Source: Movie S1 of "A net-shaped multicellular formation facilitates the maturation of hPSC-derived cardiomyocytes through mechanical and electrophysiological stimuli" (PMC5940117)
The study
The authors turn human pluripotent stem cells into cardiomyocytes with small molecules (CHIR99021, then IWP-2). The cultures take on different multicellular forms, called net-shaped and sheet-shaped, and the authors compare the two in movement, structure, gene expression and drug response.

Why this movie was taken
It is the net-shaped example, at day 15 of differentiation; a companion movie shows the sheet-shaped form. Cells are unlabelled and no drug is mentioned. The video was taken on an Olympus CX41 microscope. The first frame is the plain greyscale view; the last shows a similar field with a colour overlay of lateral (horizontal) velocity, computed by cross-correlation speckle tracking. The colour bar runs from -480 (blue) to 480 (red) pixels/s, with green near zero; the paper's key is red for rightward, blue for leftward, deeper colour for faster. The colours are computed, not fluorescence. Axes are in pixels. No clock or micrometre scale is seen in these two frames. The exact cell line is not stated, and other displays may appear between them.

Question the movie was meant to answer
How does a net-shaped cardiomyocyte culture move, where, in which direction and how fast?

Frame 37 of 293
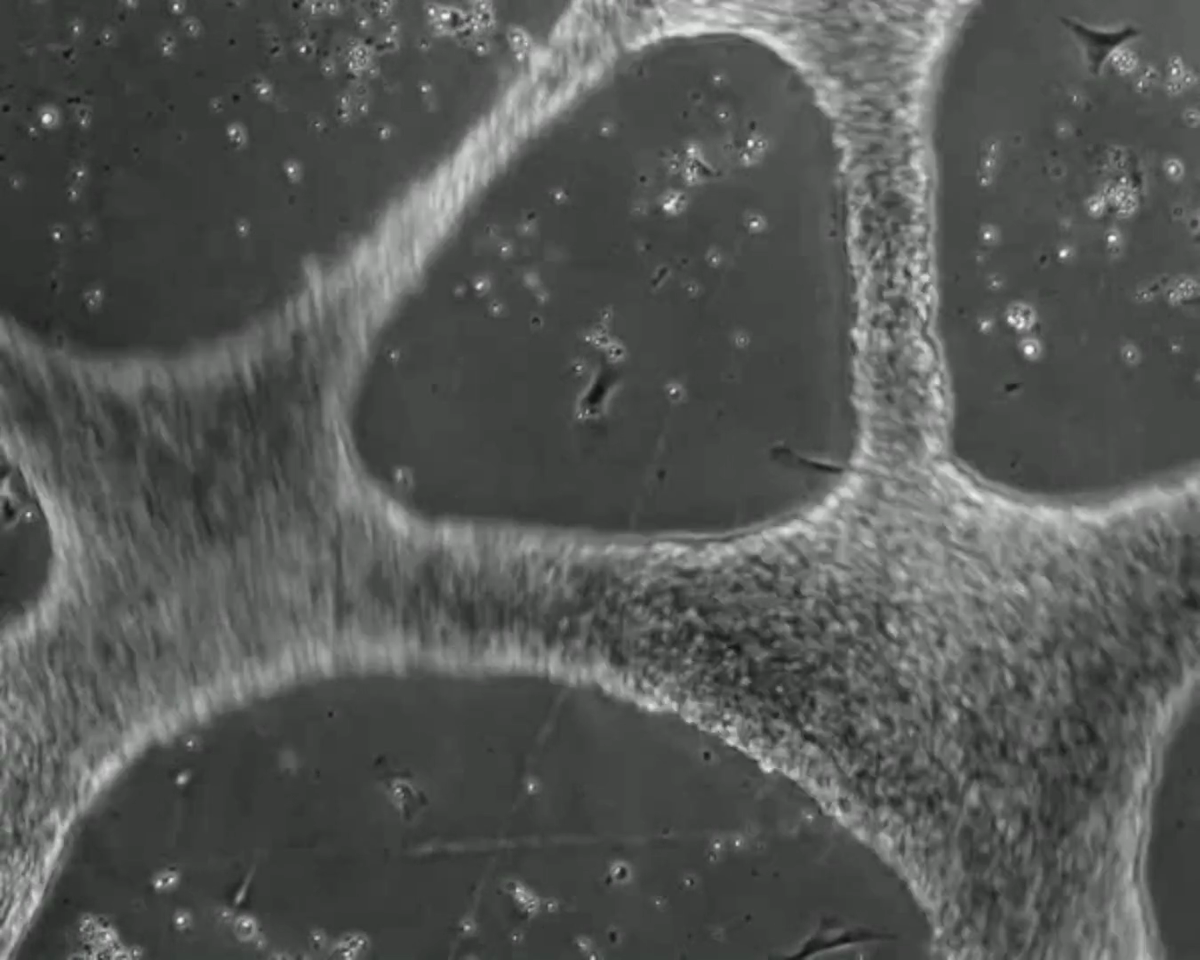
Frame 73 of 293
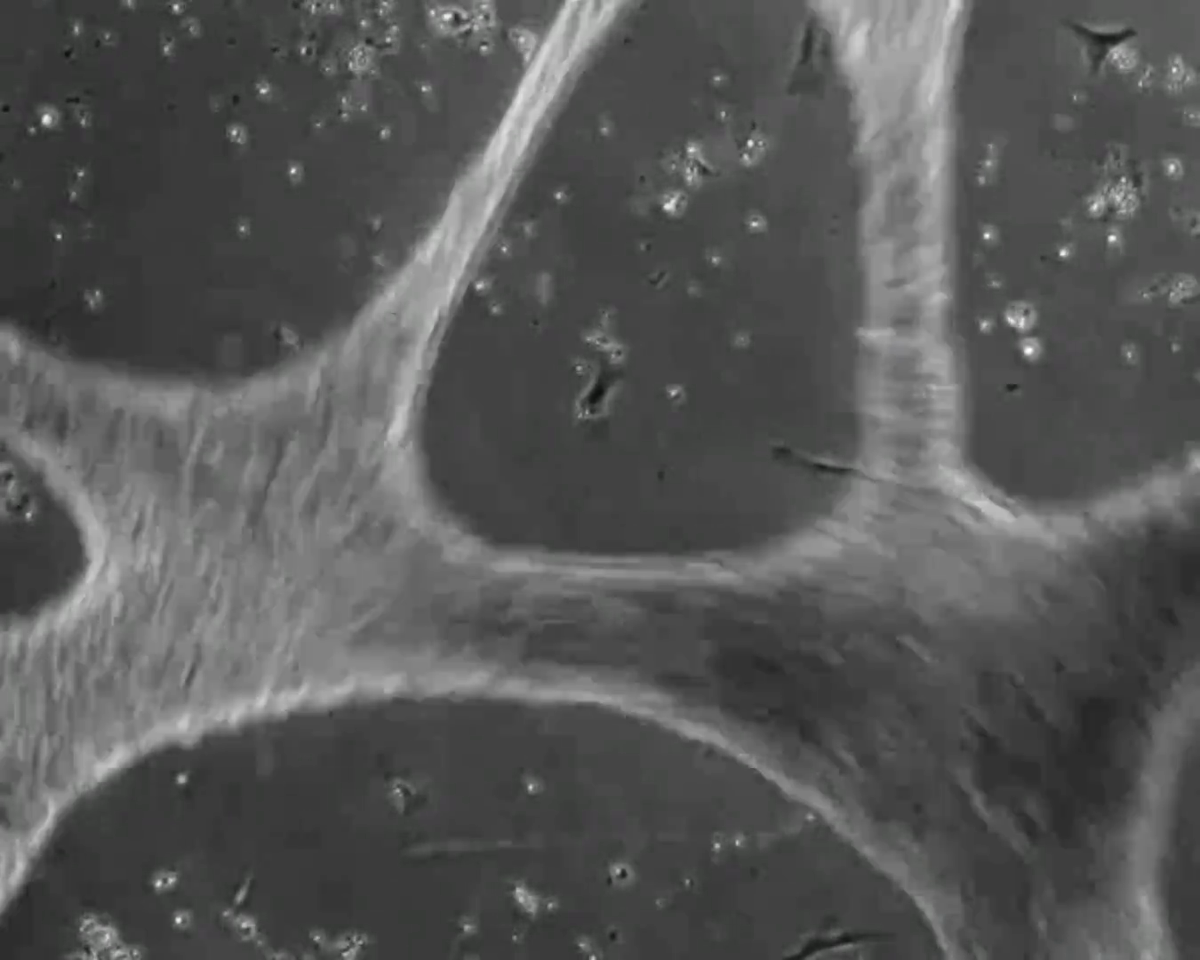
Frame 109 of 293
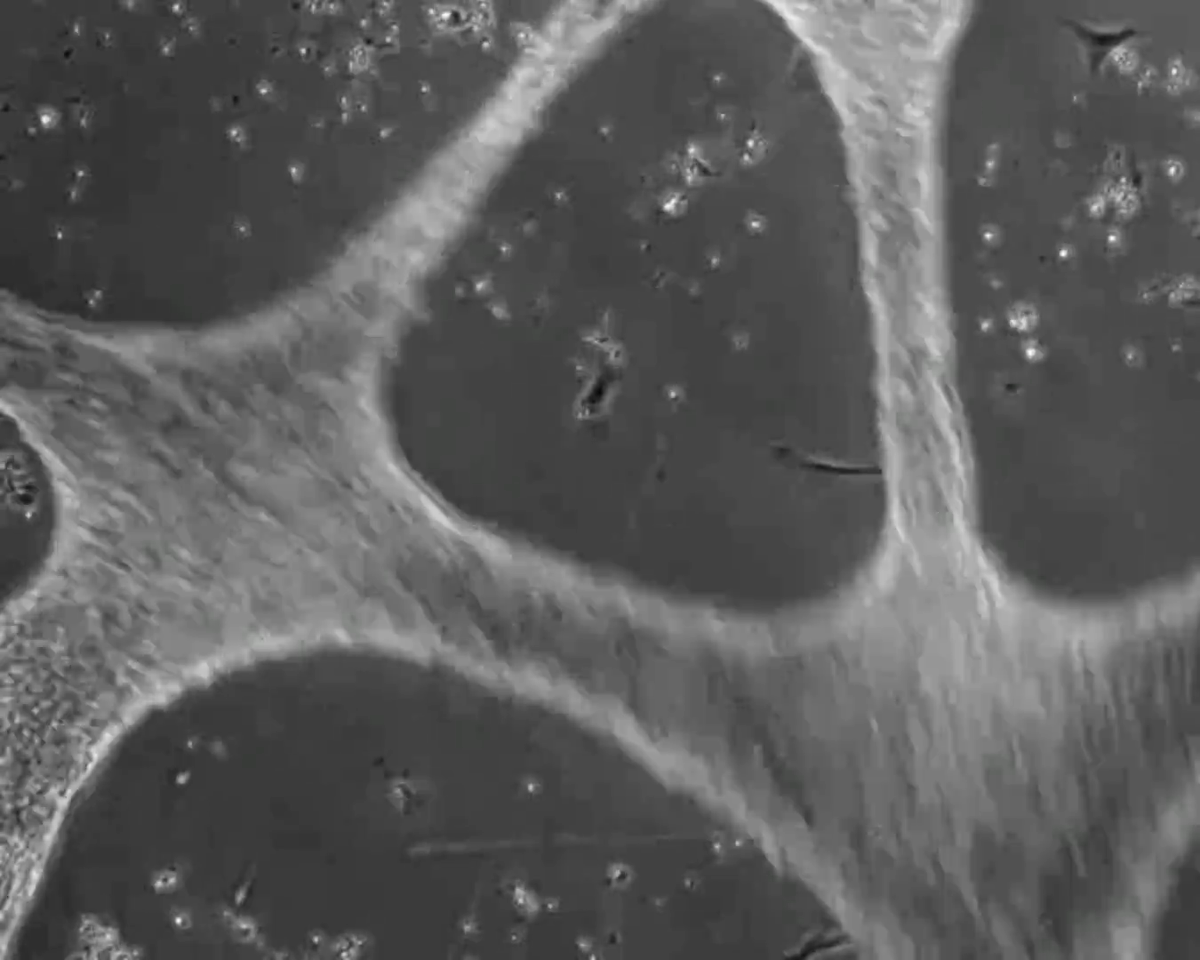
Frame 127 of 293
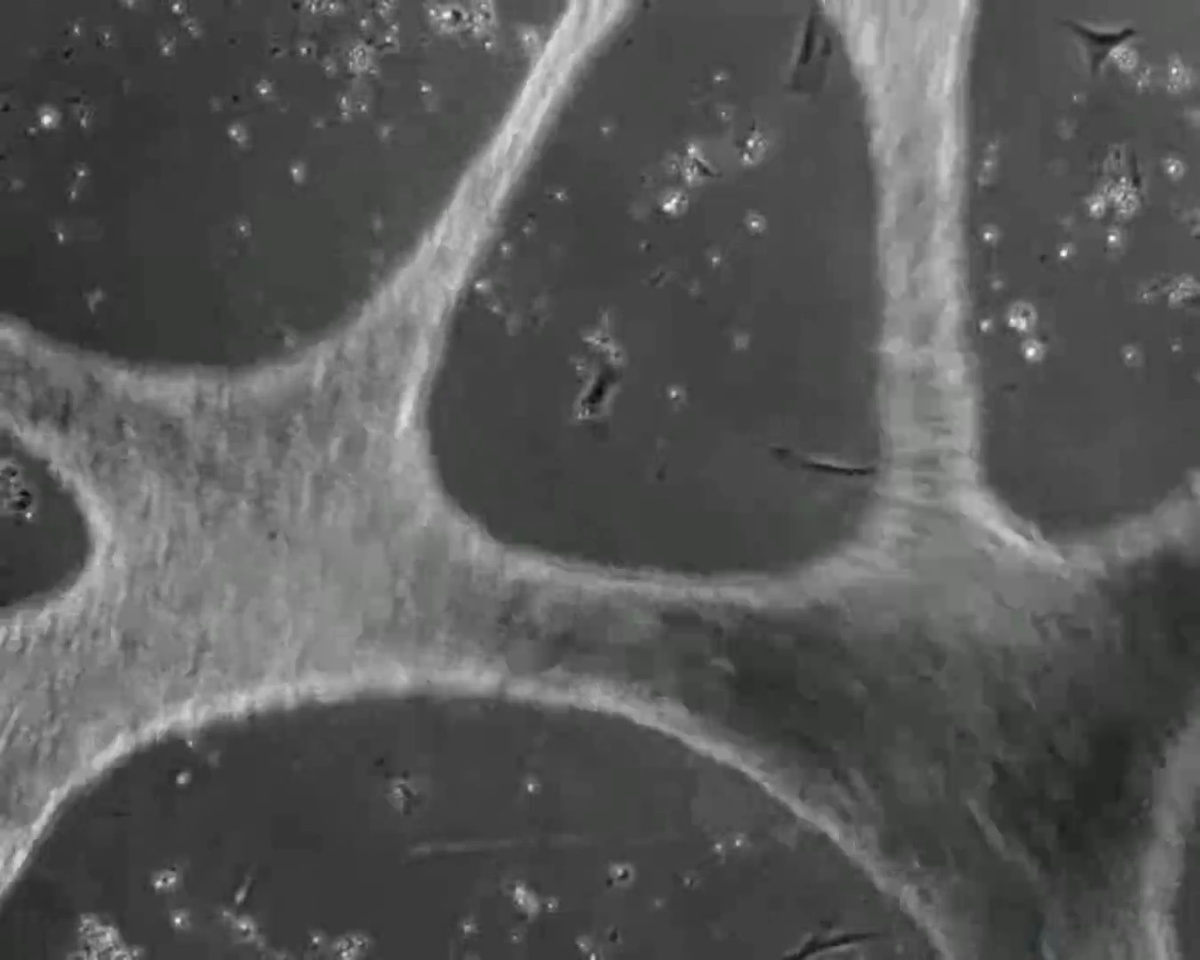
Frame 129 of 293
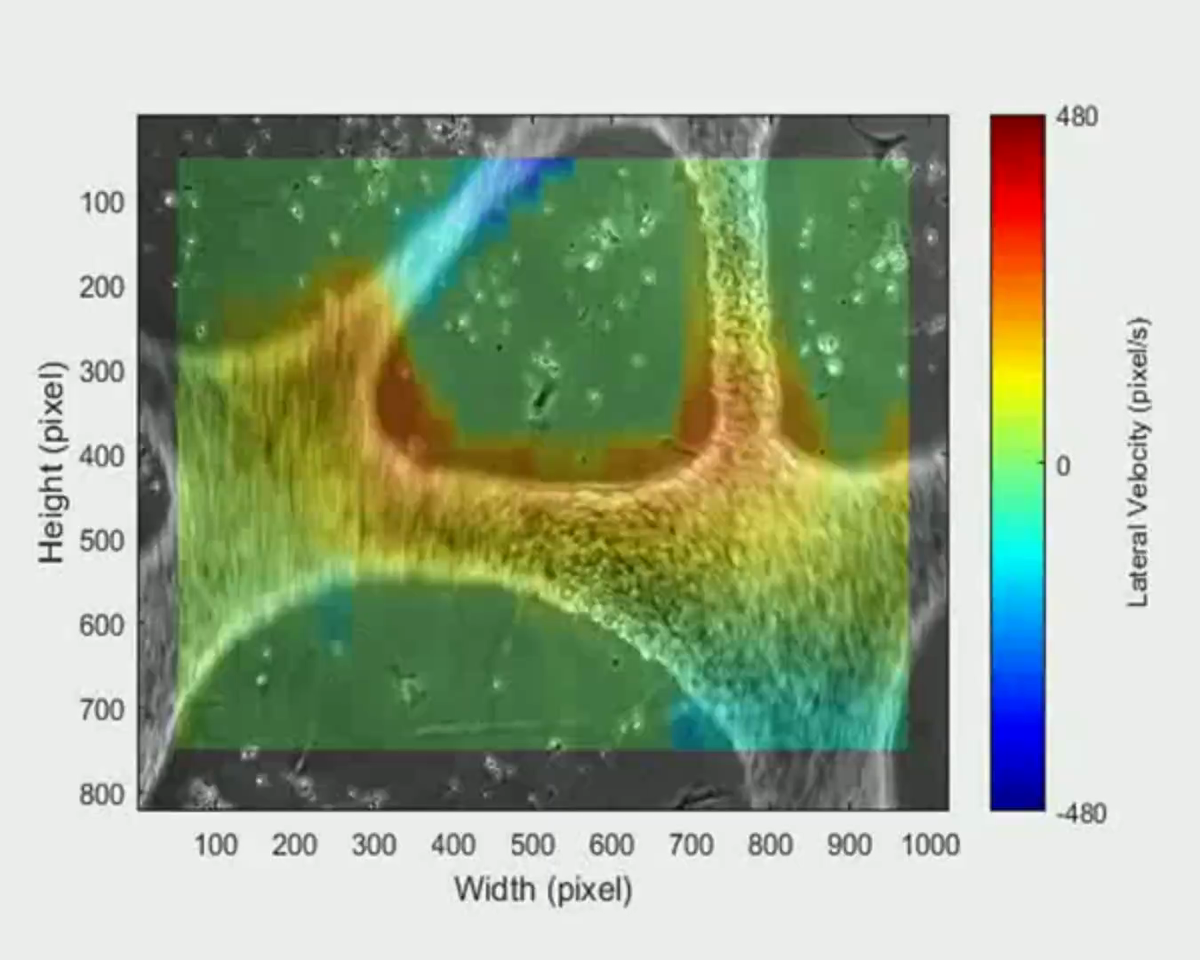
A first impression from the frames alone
Two unusually deep beats, five cycles apart, follow a different path as well as a larger one. Seen: near frames 43 and 111 the right junction drops about one and a half to two times as far as in other beats, while the vertical strand goes less far right. Frames 41 and 109 show closely matching postures. Cycle length does not visibly change, so the event changes the direction of movement and not only its size. Known: post-pause potentiation, alternans or an ectopic beat can vary contraction strength, but the first and last usually disturb timing and alternans repeats every second beat. Inference: a second contractile region, perhaps out of view, may join in only on some beats, for example at a slower rhythm or behind partial conduction block. Two events give only one interval, so a fixed 5:1 pattern is not established.

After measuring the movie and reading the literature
Heart tissue junction swings deep every fifth beat
In one film of a net of lab-grown human heart muscle, two of eight beats, five beats apart, pulled a junction about 1.7 times as far as the others, after a neighbouring strand had moved later and later relative to it on successive beats.

What could not be tested comes first. The film records movement, not excitation, in one field for eight beats. No voltage map, longer record or second net movie exists here, so cause is open. My check for a dropped beat went against it: the strand moves on 8 of 8 beats at low thresholds (6 of 8 at higher ones) and the left junction on 8 of 8.

The observation stands. In 2 of 8 beats, five apart, the right junction travelled 164 and 176 px, against 81-126 px in the other six, while mid-strand sideways travel fell to 30 and 32 px from 59-90 px (positions). Optical flow agrees on depth. Edges and debris differ 68 frames apart, so the footage is not looped. Six tracked edges match far better at 68 frames than at one to four beats' lag.

The other beats are not alike. After the first deep beat the strand leads the junction by about 2 frames, then slips later over four beats, and after the second it leads again. Edge timing and threshold-free flow agree. The reset is seen 2 of 2 times, the full build-up once. The junction-strand loop reverses direction meanwhile, and the left junction shows the same short reset interval, about 11 frames against 14-15.

My inference is that two contracting parts of the net drift out of step and reset, and that when their pulls are mistimed the junction is less opposed and swings deeper. A Wenckebach-like delay cycle and loosely coupled pacemakers fit about equally. Evidence against includes the weak strand movements that fill the apparent pauses, lag that does not clearly grow into the second deep beat, and strand-top displacement as small on the beat after the first deep beat (38 px) as in deep beats (47 and 36 px). A mechanical mode of the loose net, or the first reader's extra region, remains possible. Partial block and a slower rhythm are therefore neither shown nor excluded.

The paper reports averages only in the text I read. Figure 4 shows near-uniform beats from another field, and the movie's overlay covers raw frames 21-38, stopping before the first deep beat. The nearest opened paper mentions a Wenckebach-like delay in engineered human heart tissue implanted in rabbit heart. What is left as new is a description of one recording. For this net, peak displacement may reflect regional timing as well as strength.

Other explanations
(1) Mechanical or nonlinear mode of a largely detached net under 1:1 excitation: about 20%. For: every region tracked moves on all 8 beats; the paper says most cells detached. Against: no obvious mechanical reason for a graded slip and sharp reset.
(2) First reader's extra region joining on deep beats, out of view: about 14%. For: junction descends faster in deep beats, 43-45 vs 21-37 px/frame. Against: the strand loses excursion on those beats, and timing shifts begin beats earlier.
(3) Re-entrant wave round a hole with changing path: about 5%. For: left and right junctions move in near antiphase; re-entry known in hiPSC-CM rings. Against: no five-beat grouping predicted.
(4) Two-beat alternans or post-pause potentiation of the junction: about 1%. Against: grouping is five; junction intervals before deep beats are 13.0 and 13.5 frames, no pause.
(5) Looped footage: under 1%. Against: edges and debris differ.

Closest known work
Nearest opened: PMC12477673, hiPSC-CM tissue implanted in rabbit heart. Same: drifting delays, intermittent entrainment and, in at least one preparation, a Wenckebach-like growing delay. Differs: graft and host, calcium and ECG, no net movement. Left as new: only the description of a five-beat slip-and-reset with a deeper, redirected junction movement in one label-free net recording.
PMC7070090 (passages): re-entrant waves in hiPSC-CM rings; no grouped beats in passages read.
PMC4452796 (passages): variable spontaneous activity in rat monolayers; no grouped deep beats in passages read.
PMC4710702 (opened by keyword, only references returned): regional calcium synchronisation.
Abstracts only: PMC4935945 (dynamical Wenckebach model), PMC8178324 (clusters synchronise), PMC11604727 (grouped beating known since 1873).

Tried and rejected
My own first reading, that the strand region drops every fifth beat (5:4), was tested with a threshold sweep and threshold-free flow and is withdrawn as a finding: 8 of 8 strand movements at low thresholds, 8 of 8 left-junction movements. Looped footage rejected. Automatic debris tracking failed. Tracks hole500 and holeL300 had gaps or an outlier and were not used. Flow has spikes at repeated frames. Movie S2 cannot test the effect. Ten literature searches found no grouped deep beats in cardiomyocyte nets; older aggregate work is poorly covered, so this is weak evidence.

